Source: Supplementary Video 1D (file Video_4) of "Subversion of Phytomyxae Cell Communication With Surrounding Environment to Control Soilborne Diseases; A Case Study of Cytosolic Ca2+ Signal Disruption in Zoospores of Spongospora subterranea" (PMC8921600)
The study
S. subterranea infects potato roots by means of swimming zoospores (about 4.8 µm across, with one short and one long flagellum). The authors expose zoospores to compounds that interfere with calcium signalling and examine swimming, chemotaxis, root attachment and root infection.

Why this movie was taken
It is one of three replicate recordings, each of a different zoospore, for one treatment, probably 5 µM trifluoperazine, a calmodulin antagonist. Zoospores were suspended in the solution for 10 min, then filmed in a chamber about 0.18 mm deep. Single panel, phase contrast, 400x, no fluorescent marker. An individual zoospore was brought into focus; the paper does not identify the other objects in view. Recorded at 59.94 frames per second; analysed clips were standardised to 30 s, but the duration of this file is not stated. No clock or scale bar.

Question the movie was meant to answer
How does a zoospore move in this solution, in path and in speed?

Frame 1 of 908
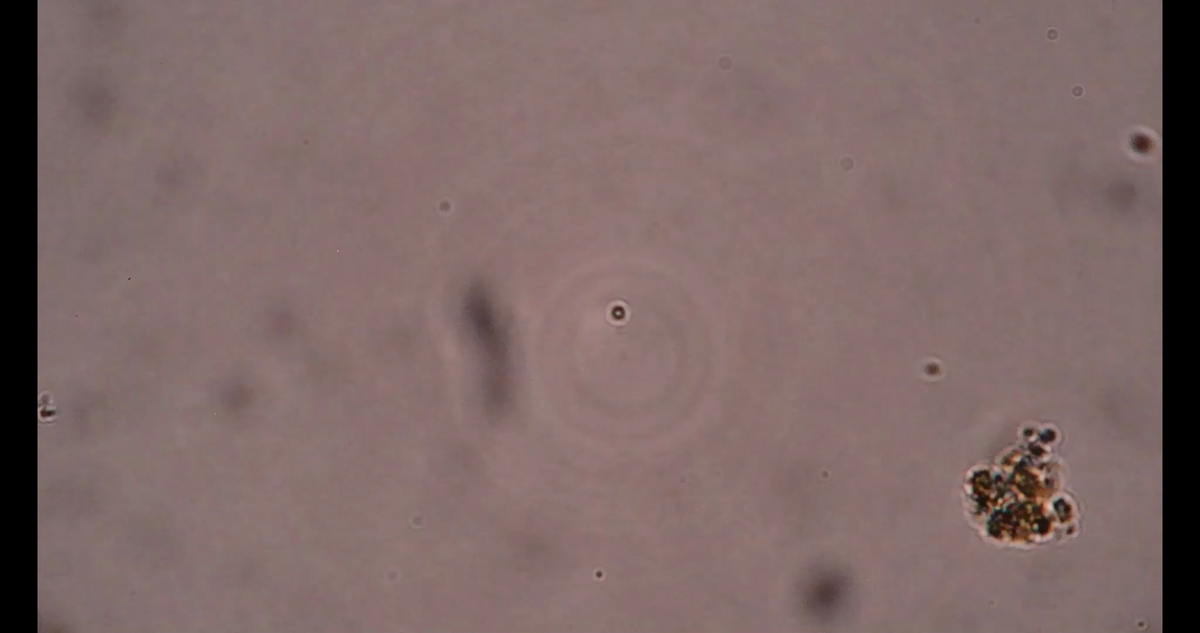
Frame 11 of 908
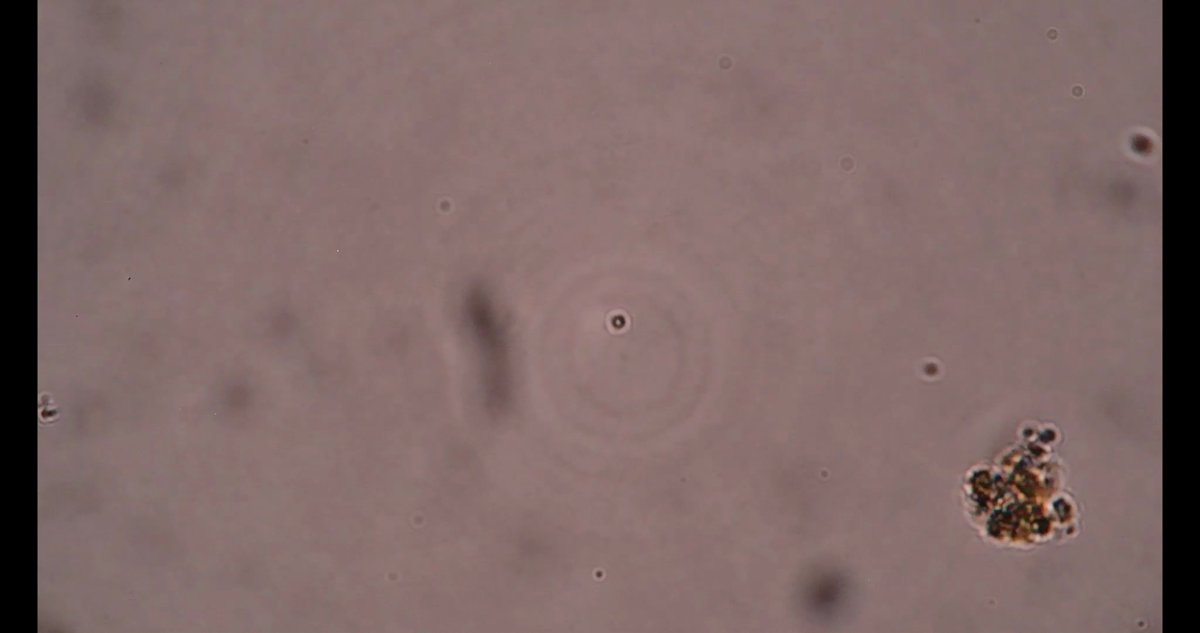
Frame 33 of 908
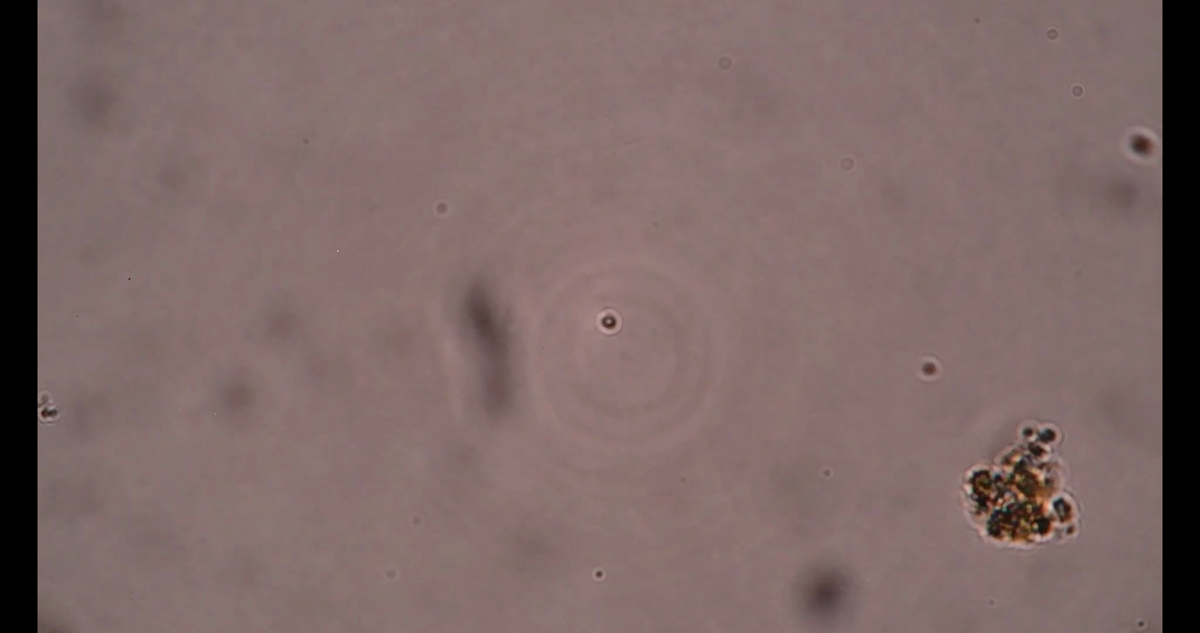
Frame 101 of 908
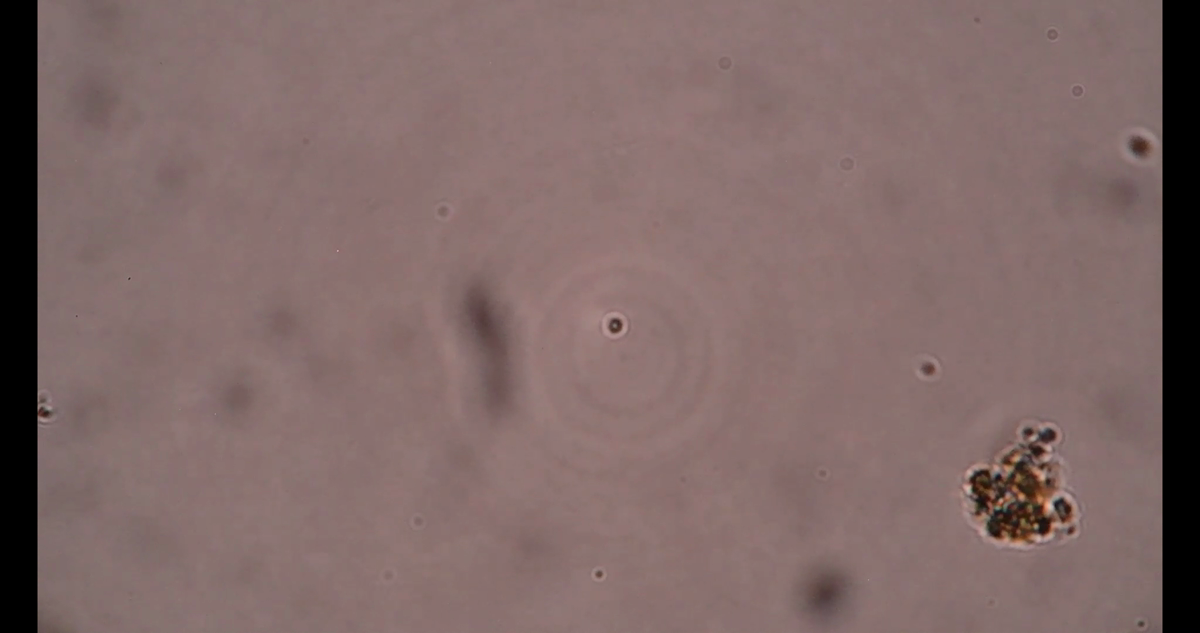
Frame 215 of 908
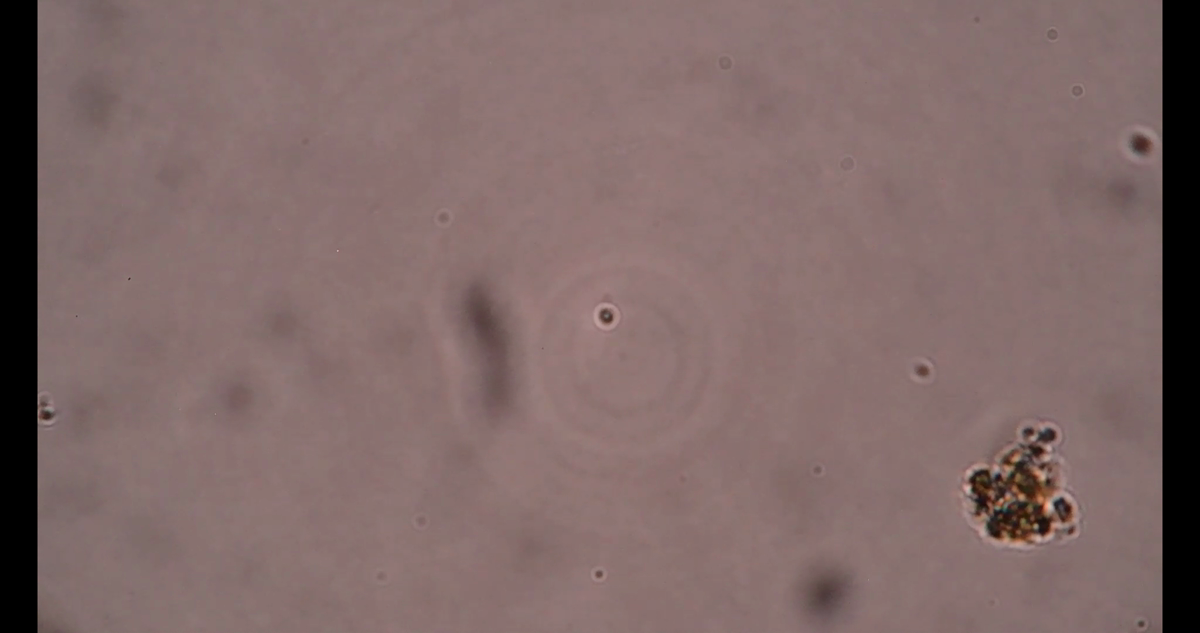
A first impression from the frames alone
The cell keeps orbiting one fixed point for the whole movie, as if held on a slack leash. Seen: by eye, nearly all sampled positions fall on or inside one ring about 2 µm in radius. The cell returns to the same left-hand point within about 1 µm at frames 130, 208, 363, 491, 622, 751 and 777. The centre shows no clear drift, although the cell pauses several times. Known: a free 4.8 µm sphere should diffuse roughly 3 µm in 30 s, and a noisy free circler should also let its loop centre wander. Several free particles drift 5-9 µm the same way, although their depths may differ. Inference: the centre is probably pinned, perhaps by a flagellum or secreted material on the glass. The cell cuts through the middle of the ring (frames 285-337, and near the centre at 156 and 803), which excludes a rigid arm but allows a slack one. This strengthens the low-confidence tether idea in the summary. It matters because a tethered cell's speed does not report the drug's effect on free swimming, and holding on by a flagellum could be an early step of attachment.

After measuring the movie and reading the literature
Drug-treated zoospore circles as if tethered
One swimming spore of the potato powdery-scab parasite, filmed as a slow swimmer in a drug, stays inside one small disc across two movies, as if held by a short slack leash, so its measured speed may not show how the drug affects free swimming.

No flow test and no image of a link is possible with these files, so anchoring is inferred. What is seen is a fixed disc, in one cell, in two of two movies of it.

Powdery-scab zoospores normally swim in loops whose centre moves on. In water (Video_1) loops of about 45 px radius drift by about 12 px over six turns and then jump. The cell in Video_4, probably in trifluoperazine, circles, pauses, cuts across the middle and briefly turns back, yet stays in one disc of about 10 px radius, roughly 3-4 um. The disc's centre moves at most 0.56 px between thirds of the movie, with the stage still.

Is this more than tight circling? Free paths rebuilt from its own steps and turns spread about two to three times farther. The test did not reject any of 30 simulated free circlers or 20 shrunken copies of one control track. It did weakly reject the short second control, Video_2, at three of four block lengths, so it is not perfect. A small free diffusion of the centre would nearly always have shown.

Video_6, filed as another replicate, supports this. A stuck speck coincides to within 0.3 px, and four drifting particles in its last frame lie close to those in the first frame of Video_4. The clips are very probably one cell, filmed in succession with a short gap. The orbit centre agrees to about 2 px, although it is displaced 7 px in the middle of Video_6, when the cell lingered at one side. The paper says that each treatment was filmed with three different zoospores.

Videos 5 and 7 are also confined by the same test, making three of three drug-treated cells. But their centres wander relative to loop size nearly as much as the control's, and in Video_7 the loops widen. I do not claim anchoring for them.

For the main cell I favour a slack anchor at about 80%. A flagellum or secreted strand is plausible; an unseen pocket is not excluded. Flow or flagellar imaging would decide.

The paper plots the disc (Figure 4Jii) and treats it as a swimming pattern. Tethered turning is known in sperm and flagellar attachment in Crithidia; I found no report for plasmodiophorid zoospores. If right, one reported speed describes a held cell, and the trifluoperazine replicates may be two cells. Whether the drug causes sticking cannot be told from three cells. Treatment labels are inferred from file order.

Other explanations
1) Free circling with a drug-altered beat (about 12%). For: the water control also loops, with its centre moving only about 12 px over six loops of radius about 45 px, i.e. 0.27 of the radius, before hopping 80 px; Video_2, a control, is weakly rejected by the same test. In Video_5 the centre moves 1.9 px for a radius of 10.5 (0.18) and in Video_7 0.8 px for 5.6 (0.15), near the control's value. Against, for this cell: centre shift 0.06 of the radius, surrogate and centre-diffusion tests, persistence through pauses and a reversal.
2) Cage or cavity, such as an invisible mucilage shell (about 6%). For: it too gives an outer limit and free interior, and the tests here cannot separate it from a leash. Against: no wall is seen.
3) Cell body stuck directly to glass and rocking (about 2%). Against: the centroid moves over a disc about one and a half dark-body widths across.
4) Stage, compression or tracking artefact (below 1%). Against: stuck speck steady to under 0.1 px, aggregate to 0.4 px, no zero steps.
5) Hydrodynamic trapping at a wall: explains staying near a surface, not a fixed lateral point (established knowledge).

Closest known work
PMC4354980 (opened), the nearest: mouse sperm loosely tethered to the chamber rotate around the attachment point and can release; free non-rolling sperm circle. Same: motile flagellate turning about a temporary attachment. Differs: sperm attached at the head base, flagella imaged. Left as new: a probable case in a plasmodiophorid zoospore, inside data reported as free swimming.
PMC11520290 (opened): Crithidia attaches to a dish by flagellum or anterior end before differentiating; differs in organism and stable plaque.
PMC5491521 (abstract only): confined Brownian motion of bacteria held by reversible tethers.
PMC5680276 (abstract only): human sperm tethered by the head rotate around the tethering point.
PMC9944879 (keyword read): Spongospora root attachment; hits for flagella, adhesion and tether only in the reference list.
Nine searches found no tethered plasmodiophorid zoospore in open literature. Merz's papers on these zoospores were not read.

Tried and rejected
Whole-image correlation to show that Videos 4 and 6 are continuous was negative for every pairing, dominated by background differences between the mapped clips; replaced by matching individual particles. One of those four tracks lost its signal at some point in Video_6, so it is weak.
Radial against tangential jitter as a sign of a taut leash was mixed (near the edge, Video_4 0.80 against 1.12 px, Video_6 1.04 against 1.07) and is not used.
Passive drift as a free flow test is weak: one particle moved 24 px left, but an out-of-focus one moved only about 4 px net. The reader's 'several drift the same way' is only partly right.
Video_7 orbits widen (5.6 to 6.5 px), unlike a leash of fixed length.
Speed was not calibrated because scale and frame rate are uncertain.

